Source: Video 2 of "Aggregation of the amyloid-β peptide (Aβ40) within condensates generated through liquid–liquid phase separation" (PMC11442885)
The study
The authors use a microfluidic device and fluorescence microscopy to examine the phase behaviour of purified human Aβ40, a peptide linked to Alzheimer's disease, in the presence of the small cationic aminosterol claramine and the crowding agent polyethylene glycol (PEG). There are no cells.

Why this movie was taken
It follows one water-in-oil microdroplet by confocal microscopy. Aβ40 and claramine are mixed at a 1:1 ratio; the standard assay starts from 7 µM Aβ40 (10% labelled with Alexa Fluor 488) with 5% PEG in Tris buffer, pH 7.4. Green shows the labelled Aβ40. The round green area is the aqueous microdroplet held in a trap; the dark surround is outside it, where the fluorinated oil is. The device lets water escape slowly through the oil into the PDMS, as a way of concentrating the contents at room temperature. Single panel, 500 frames; no clock or scale bar is visible in the frames supplied, and frame interval and scale are not stated for this movie.

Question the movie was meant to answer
How does the distribution of labelled Aβ40 inside the microdroplet change over time, if at all, and how do any structures seen there behave?

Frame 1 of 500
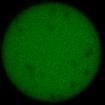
Aβ40 starts here as a dissolved peptide spread through the whole microdroplet: the labelled fraction fills the aqueous interior almost evenly, with no bright puncta, fibres or clumps. The edge fades rather than brightens, so the peptide shows no obvious build-up at the oil interface. A few faint darker patches are too weak to read as a second phase. Oligomers or clusters below the resolution limit could still be present, since even fluorescence only shows that the peptide is uniform at this scale.

Aβ40 is a short, largely disordered peptide, with a charged N-terminal part and a hydrophobic C-terminal part, and it is net negative at pH 7.4. Claramine carries a positively charged polyamine on a greasy sterol, so it could neutralise the peptide's charge and bridge chains through both electrostatic and hydrophobic contacts. PEG takes up volume and makes association more favourable. As water leaves through the oil into the PDMS, peptide, claramine, PEG and salt should all become more concentrated together.

The experiment asks whether this pushes Aβ40 past a solubility limit, and into what: liquid condensates, which should be round and able to fuse, or solid aggregates, which should be irregular and stick without relaxing. For now the droplet is a single mixed phase.

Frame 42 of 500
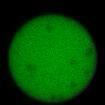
Water is leaving the microdroplet while Aβ40 stays behind, so the peptide is becoming more concentrated but is still dissolved. The droplet loses about 11% of its diameter, steadily and without a jump, and the labelled peptide brightens across the whole interior as it shrinks. If the droplet is roughly spherical, that is about a 30% loss of volume and a 1.4-fold rise in concentration; a flattened droplet would give less. Claramine, PEG and buffer salts should be concentrating too. The added salt could partly screen the claramine–Aβ40 attraction even as crowding favours association.

No puncta, fibres or bright rim appear, so Aβ40 has not visibly crossed a phase boundary, although small clusters could be hidden in the even signal.

The faint dark patches hold their positions while the shrinking boundary moves past some of them. They probably belong to the device or optics, which strengthens the earlier view that they are not a second peptide phase.

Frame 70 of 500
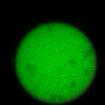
Aβ40 keeps concentrating without visibly separating. Water loss takes roughly another 8% off the microdroplet's diameter, at a pace close to before, and the labelled peptide brightens throughout the interior. A spherical droplet would have lost about a fifth of its remaining volume, raising concentration about 1.25-fold over this interval and roughly 1.8-fold since the start. The brightening fits peptide being retained while water leaves, although display intensity is not a calibrated concentration.

No discrete punctum or fibre appears and persists, and the oil interface gains no bright rim. The slightly grainier interior shifts from frame to frame and resembles compression texture, so it is not evidence of clusters. Aβ40–claramine complexes may be forming below the resolution limit, but the mixture has not visibly passed its phase boundary, or nucleation is lagging behind concentration.

The droplet withdraws mostly from one side while staying close to the opposite boundary, probably because the trap holds it there.

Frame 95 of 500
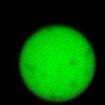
Aβ40 remains in a single visible phase even as water loss pushes its concentration to roughly double the starting value. The microdroplet loses about another 6% of its diameter, smoothly, while the labelled peptide brightens throughout. For a sphere, that means about 17% less volume, a 1.2-fold concentration step and about 2.2-fold since the start. The gradual brightening fits this retention of peptide and gives no sign of a sudden switch in its state.

No lasting punctum, fibre or bright rim appears, and no area dims as it would if peptide were being drawn into a dense phase. Either the mixture is still below its phase boundary, or it is already supersaturated and waiting for nuclei; these frames cannot separate the two. Small Aβ40–claramine complexes may be present, unresolved. The centre is now nearing the display's ceiling, so weak early clusters there would be harder to see.

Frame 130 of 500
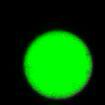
Aβ40 is being concentrated faster as the microdroplet gets smaller, still with no visible separation. Water loss takes another 10% or so off the diameter, at a pace similar to before. For a sphere, that is about 27% less volume and a 1.4-fold concentration step, bringing the peptide to roughly three times its starting level. Because volume falls with the cube of radius, steady shrinkage drives concentration up ever more steeply, and claramine, PEG and salt rise with it.

The labelled peptide now saturates the display over nearly the whole interior, so its smoothness no longer shows that Aβ40 is uniform there; small dense clusters could be hidden, and the fixed darker patches fade from view for the same reason. Large-scale demixing is less likely, since it should leave peptide-poor regions dimmer, and none appear. At the unsaturated margin, tiny specks flicker without persisting, so they are not convincing nuclei.

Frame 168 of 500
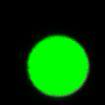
Aβ40 is still being concentrated without visible separation. Water loss takes another 11% or so off the microdroplet's diameter at a steady pace; for a sphere, that is about 30% less volume and a further 1.4-fold concentration step, to a little over four times the start. If this droplet began at 7 µM, total peptide would now be near 30 µM.

The oil interface stays round and smooth as its area shrinks. In other work, Aβ adsorbs to hydrophobic interfaces and can form films; a stiff film here would probably wrinkle or flatten under compression, so the boundary still behaves like a fluid one. The sharper edge probably reflects display saturation spreading outward, not peptide gathering at the rim.

The droplet now retreats on all sides, though unevenly, so the trap no longer appears to hold one edge in place. No lasting punctum or peptide-poor region appears, but saturation could still hide small Aβ40-rich clusters.

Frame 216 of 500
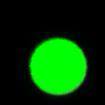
Aβ40 keeps concentrating in one visible phase, but water is now leaving the microdroplet more slowly. The diameter falls about 7% over these 48 frames, against 11% over the previous 38. For a sphere, that is about 21% less volume and a 1.25-fold step, bringing total peptide to roughly five times the start, or 35–40 µM if it began at 7 µM. This corrects the expectation at frame 130 that concentration would climb ever more steeply.

Water may be leaving more slowly because the concentrated PEG and solutes lower its activity, because the nearby oil and PDMS are wetter, or because the droplet touches less of the device. Peptide brightening could also push the apparent edge outward, hiding some shrinkage.

The oil interface still contracts evenly and stays round, and no peptide-poor region opens inside. Faint specks come and go without growing. Saturation still leaves small Aβ40-rich clusters possible, so the phase boundary cannot be placed yet.

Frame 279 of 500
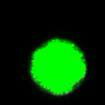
Aβ40 now appears to be leaving the single mixed phase. The microdroplet stays smooth and round through frame 258; faint grain appears along part of its margin by about frame 264 and nearly all the way around by frame 269. By frame 276 dim bays cut into the labelled region, while neighbouring lobes still reach almost to the former edge. The fine grains and broader bays suggest that many small peptide-rich domains formed almost together and are coarsening, leaving peptide-poor solution between them and the oil.

From about frame 276 the grains and bays also move together around the margin, first one way and then the other, by a few degrees per frame. The contents are therefore swirling as they separate, which should bring young domains into contact. Nothing here shows what drives the swirl; uneven interfacial tension or flow in the oil are guesses.

Water loss had nearly stalled beforehand, with only about 2% off the diameter by frame 258. The onset therefore came with little further concentration, at roughly five to six times the start by the spherical estimate, which fits a narrowly crossed threshold or a supersaturated mixture that finally nucleated.

Buckling of an interfacial film could also scallop the outline, but the faintest signal keeps a rounder outline than the bright signal, so the bays more probably hold dilute peptide inside a round oil boundary. Saturation hides whether the interior is separating too, and liquid cannot yet be told from solid.

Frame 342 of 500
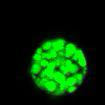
Aβ40 has now demixed throughout the microdroplet, into peptide-rich domains separated by peptide-poor solution. Fine grain spreads inward from the margin by frame 289, small round domains stand out along one side by frame 300, and dark channels cross the interior by frame 311.

The separating contents turn almost as one body: about 50° one way by frame 285, roughly 35° back over frames 290–295, then about 45° forward again, with inner and outer domains keeping together over frames 297–310. During this last turn a peptide-poor crescent opens along one margin by frame 303 and refills by about frame 309. Dim signal fills the crescent out to a still-round boundary, so it is dilute solution and not a buckled surface film. The turning stops by frame 311 and the domains then hold their places, either because the flow has ended or because touching domains have jammed or settled against the boundary.

The diameter barely changes, so separation runs without appreciable further water loss. The domains become fewer and larger while the channels widen and darken, which favours liquid condensates coarsening by coalescence as the swirl brings them together, probably with claramine bridging Aβ40 chains. Elongated, lobed bodies still persist at frame 342, perhaps touching domains or a viscous phase.

The domains fill most of this optical section, surprisingly much for peptide at tens of micromolar. They may have settled into this plane, or saturation may enlarge them.

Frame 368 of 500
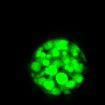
The Aβ40-rich domains now change shape in sudden steps, as touching liquid bodies would. The long body below the droplet's centre holds its form through frame 351, and in the very next frame a compact domain and a separate, larger round one stand in its place. The round one stays drawn out to a point on one side until about frame 362, then keeps a smooth outline to frame 368. A rigid aggregate should stay elongated; a bridge that breaks, or domains that join, lets surface tension round the pieces quickly. Many neighbours shift in the same two frames, so one event may have jolted the whole packed set, although a small change in the optical section could contribute.

A domain flattened along the oil interface splits by about frame 349 into an oval and a thin sliver. The sliver vanishes between frames 350 and 351, and the oval between 361 and 362, leaving a faint arc at the boundary, perhaps a thin peptide layer. The second loss leaves the rest of the section almost unchanged, so a focal shift is unlikely, and it is too abrupt for slow dissolution into larger domains. The domain probably spread on the oil interface or merged with a neighbour outside this plane; neither is seen directly.

The droplet's diameter scarcely changes while peptide-poor gaps widen, so domains are rearranging within a nearly fixed volume. Net settling into this plane, suggested at frame 342, now looks less likely.

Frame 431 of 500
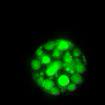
The Aβ40-rich domains keep coarsening like a liquid, and one probable fusion can now be followed. Just inward of the upper-left margin, a small domain runs into its neighbours as an elongated band at frame 379. The band persists through frame 388 and is replaced by one rounder body in the very next frame, which stays compact. Surface tension pulling merged condensates together explains this better than sticking solids. The long wait before the quick change suggests that draining the thin layer of solution between touching domains, more than their own flow, limits coarsening. A marginal domain on the far side shrinks just as abruptly between frames 404 and 405, perhaps by merging out of plane.

The central domain also becomes continuous with a fainter neighbour by about frame 399, yet remains elongated at frame 431. Larger bodies relax more slowly, but the peptide phase may also be stiffening, or two domains may overlap at different depths.

Most domains dim together, by roughly 10–14% over frames 400–431, and the peptide-poor gaps dim by slightly more; the brightest bodies only seem spared because they saturate the display. So general a loss points to bleaching, or to the whole droplet slowly shifting relative to the section, more than to single domains drifting out of focus. Constant bleaching is not the whole answer, since the early brightening kept pace with shrinkage. The droplet's diameter holds, so further water loss is not driving these changes.

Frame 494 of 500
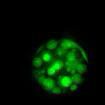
The Aβ40-rich phase stays as separate domains and rearranges less often than before, but two more sudden steps occur at the oil interface, where some of it now appears to wet. Near the upper-left margin, a small domain is gone between frames 437 and 438, leaving a thin arc at the boundary; almost nothing changes elsewhere except in the bright domain beside it, so it spread there or merged with that neighbour. Between frames 490 and 491 the top domain dims and broadens, and the faint arc beside it along the upper-right boundary brightens and becomes continuous with it. Peptide moving from the domain onto the interface would do this in one step. Other domains shift slightly at the same moment, so a small jolt or focal change could also expose the film.

The central body narrows and shows a shallow waist by about frame 473, which it keeps. This revises the frame 431 reading: its two parts may only touch or overlap in depth, with saturation having hidden the join. If they are joined, their failure to round up suggests high viscosity or stiffening.

The large round domain now dims too, and the gaps lose signal about as fast as most domains, as expected if the dimming is general; bleaching or a slow shift of the section could do this. No fibres are resolved, and the droplet's diameter holds.

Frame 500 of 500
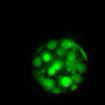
The Aβ40-rich phase does not visibly rearrange over these last six frames. The separate domains, the waisted central body and the arc joined to the top domain all persist, and changes in their brightness and outline are no larger than frame-to-frame flicker. The arc's persistence fits peptide wetting the oil interface, but does not rule out a focal shift.

The movie therefore ends with demixing complete but coarsening unfinished: a fully relaxed liquid would lower its surface energy by gathering into one domain or spreading on the interface. Slow encounters, high viscosity or partial stiffening could each hold many domains apart. The earlier rounding and probable fusion favour liquid condensates, at least at first. Fluorescence recovery after bleaching would show whether the peptide is still mobile. Claramine's role remains an inference, since this droplet has no claramine-free comparison.

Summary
Aβ40 separates from solution as the microdroplet loses water through oil into PDMS. Peptide, claramine, PEG and salt concentrate together. From frame 1 to frame 216, the droplet loses about 42% of its diameter, about a fivefold concentration if it is spherical. Until the display saturates, labelled peptide brightens in step with that spherical estimate (about 2.3-fold by frame 95), without visible separation. Saturation from about frame 130 could hide small clusters. Shrinkage slows after frame 168 and nearly stalls by frame 258.

Demixing becomes visible at frames 264–279 and crosses the interior by frame 311, leaving peptide-rich domains in peptide-poor solution. Meanwhile the contents swirl back and forth, turning almost as one body, and come to rest by frame 311. Claramine probably bridges and neutralises Aβ40 chains while PEG crowding favours association, but there is no control here; in other work claramine lowers the concentration at which α-synuclein phase separates (PMC11076612). Domains then become fewer and rounder through about frame 389, in sudden steps that include one probable fusion, and less often afterwards. By frame 500, separate domains, a waisted central body and an arc at the oil interface remain. High viscosity, slow encounters or partial stiffening could explain this unfinished coarsening.

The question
Labelled Aβ40 goes from evenly spread to concentrated in many micrometre-scale or smaller domains (no scale is given), most of them rounded. The movie answers this part clearly: frames 1 and 95 show one visible phase, frames 269–311 show separation, and frames 368 and 500 show distinct domains.

It only partly answers how they behave. Quick rounding between frames 351 and 352 and a probable fusion between frames 388 and 389 favour liquid condensates over rigid aggregates. Several domains at the oil boundary vanish within one frame while the rest stays nearly unchanged (frames 361–362 and 437–438), which fits merging or spreading better than focal drift or slow dissolution. Gradual transfer of peptide from small to large domains is not established here, because domains and gaps all dim together late on. The central body stays waisted. No fibres are resolved. Saturation blurs the exact onset, and the movie cannot establish internal mobility, reversibility or claramine's requirement.

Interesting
1. Demixing becomes visible after shrinkage has nearly stalled (frames 216–279). The mixture may have been supersaturated and awaiting nuclei; a barely crossed threshold or hidden earlier clusters are alternatives. Confidence: low to moderate. Test: halt water loss at several concentrations, then measure waiting times with unsaturated imaging.

2. The contents rotate back and forth while demixing, then stop (frames 276–311). The swirl may speed coalescence, and its end may leave domains jammed or settled; outside flow or uneven interfacial tension could drive it. Confidence: high for the motion, low for its cause and effect. Test: tracer beads, neighbouring droplets and different surfactants.

3. Domains fill much of the optical section (frames 342–368), although total peptide should be only about 40 µM, roughly 0.2 mg/mL, if it began at 7 µM. They may be dilute in Aβ40 and rich in claramine, PEG or water. Settling or saturation could exaggerate their volume. Confidence: low. Test: calibrated z-stacks with labelled PEG and chemical mapping of claramine.

4. A faint peptide arc at the oil interface brightens and joins the top domain in one step (frames 490–491), as that domain dims. The condensate may wet that surface; wetting speeds maturation of α-synuclein condensates (PMC12661020). A jolt or focal shift could also reveal an existing film. Confidence: moderate for interfacial peptide, low to moderate for spreading. Test: z-stacks, different surfactants, and photobleaching recovery comparing arc and interior domains.

